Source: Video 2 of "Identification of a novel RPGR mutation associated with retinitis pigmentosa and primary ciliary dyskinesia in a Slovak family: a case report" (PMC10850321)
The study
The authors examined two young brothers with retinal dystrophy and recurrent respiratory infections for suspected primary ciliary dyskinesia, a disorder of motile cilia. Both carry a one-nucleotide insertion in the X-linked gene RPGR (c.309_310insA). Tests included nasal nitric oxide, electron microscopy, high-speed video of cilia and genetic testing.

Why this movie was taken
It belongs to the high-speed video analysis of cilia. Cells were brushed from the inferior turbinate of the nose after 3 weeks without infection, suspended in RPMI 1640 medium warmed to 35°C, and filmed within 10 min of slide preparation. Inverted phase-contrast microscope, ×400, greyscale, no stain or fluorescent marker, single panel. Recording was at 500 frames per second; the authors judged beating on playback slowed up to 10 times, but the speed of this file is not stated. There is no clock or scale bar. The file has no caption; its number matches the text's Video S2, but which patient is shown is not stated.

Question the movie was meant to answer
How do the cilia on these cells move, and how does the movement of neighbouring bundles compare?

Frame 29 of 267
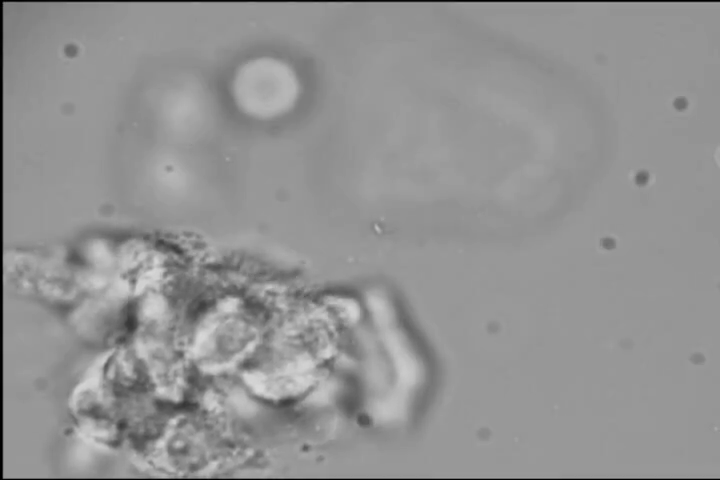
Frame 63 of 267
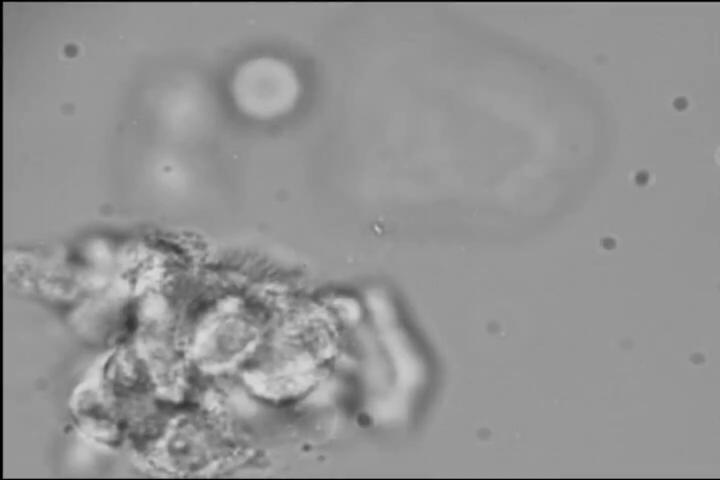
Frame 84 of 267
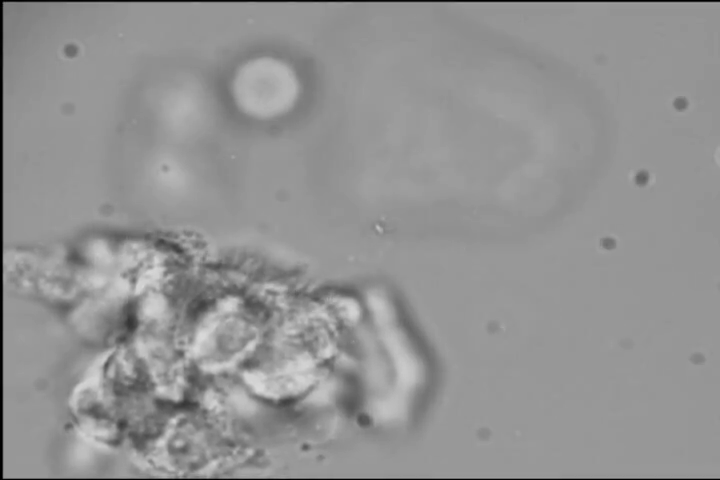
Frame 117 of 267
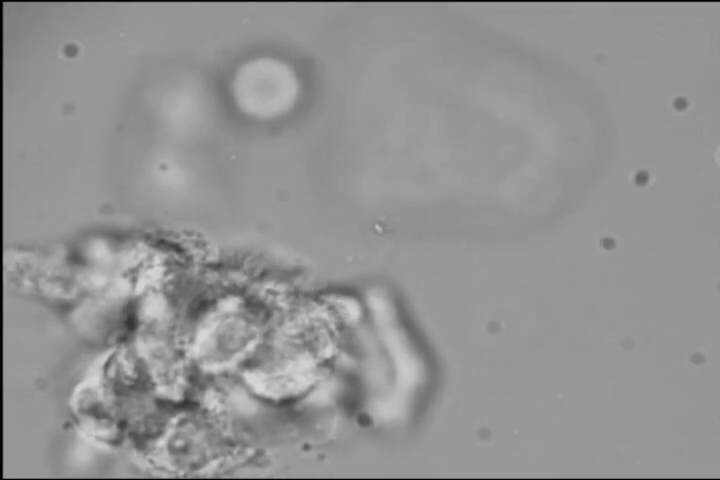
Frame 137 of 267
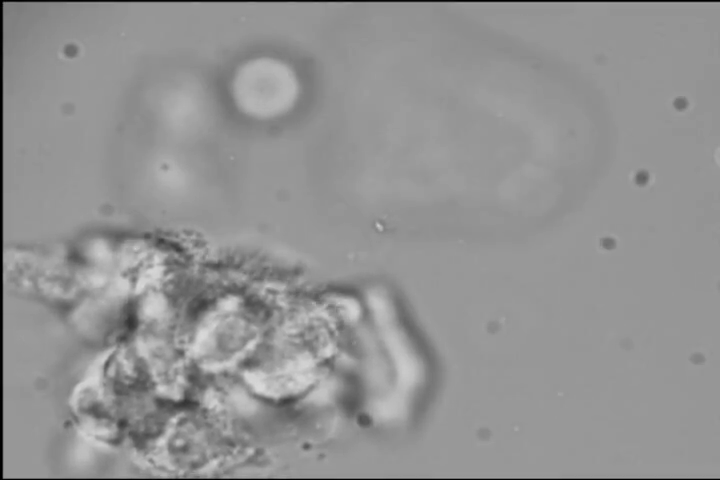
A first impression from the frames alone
The slow bundle may be locked 2:1 to the mid-edge tuft across a patch that does not beat. Seen in frames: the slow cilia begin inward sweeps near frames 30, 80, 130, 182 and 235. Every second upright posture of the mid-edge tuft falls near 19, 68, 118, 170 and 221, so each sweep starts about 11-14 frames after one. The slow intervals are about 50, 50, 52 and 53 frames; the matching two-beat intervals are about 49, 50, 52 and 51, so both lengthen slightly over the film. Two independent clocks could start near 2:1 by chance, but would not be expected to drift together. Inference: slow, perhaps overloaded, cilia may respond once per two pushes from their neighbour, through fluid or the shared cell sheet (subharmonic entrainment). Strongest alternatives are chance over only five sweeps, reading error of a frame or two, and repeated or dropped frames in the file, which would stretch both bundles alike.

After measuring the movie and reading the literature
Slow cilia patch near half speed, lock unproven
In one short film of nasal cells, five sweeps of a slow cilia bundle come at close to half the rate of a neighbouring bundle, but the delay between them grows by about five frames, so a fixed 2:1 link is not shown, and two bundles that merely beat at nearby rates remain the simpler reading.

Untested first: no test of locking over hundreds of beats, no known 2:1 pair as a control and no perturbation were possible. The evidence is one pair of bundles in one film, with five slow sweeps.

The clump carries several groups of cilia. Left of a mottled cap, a blurred bundle makes one large inward sweep about every 52 frames. To its right, the middle of the edge tuft beats about every 25. The first reader proposed that the slow bundle answers every second beat of the tuft, because the lag looked constant and both rhythms seemed to lengthen.

The rhythms are real, and the reader's frame numbers were good to a frame or two.

The constant lag does not survive finer timing. The bright line of the sweep, followed through eight image rows, lags the tuft by 15.1, 17.4, 19.0, 19.7 and 20.5 frames, rising at four of four steps. With my estimated timing errors the total slip is 5.4 frames (2.6-8.3). All 16 template runs on the slow bundle gave longer periods than all 16 on the tuft, and the recurrence estimates do not overlap. Against this, sweep onsets read by eye slip only about three frames, the slip shrinks late in the film, and the upper half of the tuft (51.3 frames per two beats, SD about 0.7) cannot be told from the slow bundle's 51.7.

Shared lengthening is not shown. The tuft's two-beat interval rises and partly returns (49.2, 49.8, 51.7, 50.5); the slow interval stays within noise (51.5, 51.4, 52.4, 51.3). Their correlation of 0.78 rests on four points (p = 0.11). Repeated frames are unlikely: none were found in the active area, and a third bundle did not follow the tuft.

The simplest account, inferred rather than shown, is separate bundles whose rates happen to lie near 2:1. With four random rhythms, some pair comes this close in about one draw in six. Weak coupling is not excluded: the cap rocks faintly at about both rhythms.

The source paper cites this film for bundles beating in an uncoordinated manner, without rates or phases. The nearest opened result is the zebrafish nose, where patches keep different stable rates and synchrony is only local. Mixed slow and fast cilia are known in RPGR patients' airway cells, and mismatched Volvox flagella drift in phase when far apart. I found no report of 2:1 locking between airway bundles, and this film does not establish one. A full-rate recording over hundreds of beats would decide.

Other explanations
1) True 2:1 (subharmonic) entrainment, about 6%. For: ratio 2.05, late flattening, interval r=0.78 (p=0.11, n=4), near-constant onsets, upper-tuft period. Against: offset rises at 4 of 4 steps, no resolved common drift, tuft slowing not followed.

2) Weak coupling without a fixed lock, through fluid or the cell sheet, about 17%. For: the cap, which lies between them, rocks horizontally at both 52.8 and 24.1 frames, so a mechanical path may exist. Against: only ~0.17 px, and passive rocking says nothing about timing control. Not measured separately from independence.

3) Frame-timing fault stretching both bundles alike, <1%. No repeated frames in the active area; the tuft's interval changes are not shared by the slow bundle or by the third bundle (r=-0.56 against the tuft).

4) Passive tugging of the slow cilia by the tuft, <2%. Sweeps travel ~15-20 px against ~0.2 px rocking, with their own period.

5) Reading error as the source of the constant lag: likely contributes. The reader's frames were good to 1-2, but onset is gradual; the sweep line is sharper. Even so, the reader's own times, taken literally, give lags of 11, 12, 12, 12, 14.

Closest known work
Nearest opened: PMC9940908 (passages). In zebrafish nose, beat frequency is heterogeneous, in stable frequency patches, with synchrony only local. Same: neighbouring patches with different rates. Differs: species, healthy tissue, no integer ratio in the passages read. What is left as new: only the near-2:1 ratio in one pair, which may be chance.

PMC10850321 (opened): same film, reports uncoordinated bundles; no rates per bundle.

PMC13178666 (opened, passages): airway cells of RPGR patients show heterogeneous frequency and waveform within a patient, mixed slow and fast cilia, uncoordinated beating. No 2:1 test in the passages read.

PMC4113993 (opened, passages): two Volvox flagella of different rates drift in phase when far apart, slip at intermediate distance, lock when close; a 1:1 template for drift against locking.

PMC3973360 (opened, passages): phase slips in Chlamydomonas, 1:1.

PMC5156917 (abstract only): driven hair-cell bundles show high-order mode-locking; sensory bundles under imposed drive, not motile cilia.

My searches found no 2:1 locking between airway ciliary bundles; the search covers titles and abstracts only.

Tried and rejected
- Whole-clip spectra could not separate 48.8 from 61 frames.
- Slow-period estimates disagreed: sweep line 51.7, whole-bundle recurrence 52.5-53, Hilbert 54.8; columns outside x129-141 gave 52-56.5. I used the sweep line because it is sharp; it is also the estimate closest to 2:1.
- Hilbert phase M-2L (+0.60 tuft cycle, frames 26-226) is three times the sweep-line slip; only its sign is used.
- Parts of the tuft do not all agree: left 25.35, right 25.30, lower 25.29, upper 25.67 (SD 0.06-0.36). The left end of the tuft and the far-right bundle matched weakly (0.24-0.29) and are not firm controls.
- The clump's rocking shows ~46.5-47.6-frame components as well as 52.8, unexplained; the out-of-focus background sphere also gives a weak 48.8-frame peak (0.07 px).
- The first rocking measurement failed on a library error and was redone.
- No conversion to Hz: playback rate unknown; at 500 fps the tuft would be ~20 Hz, well above the paper's 5.5-7.5 Hz, so the file probably drops recorded frames (inference).

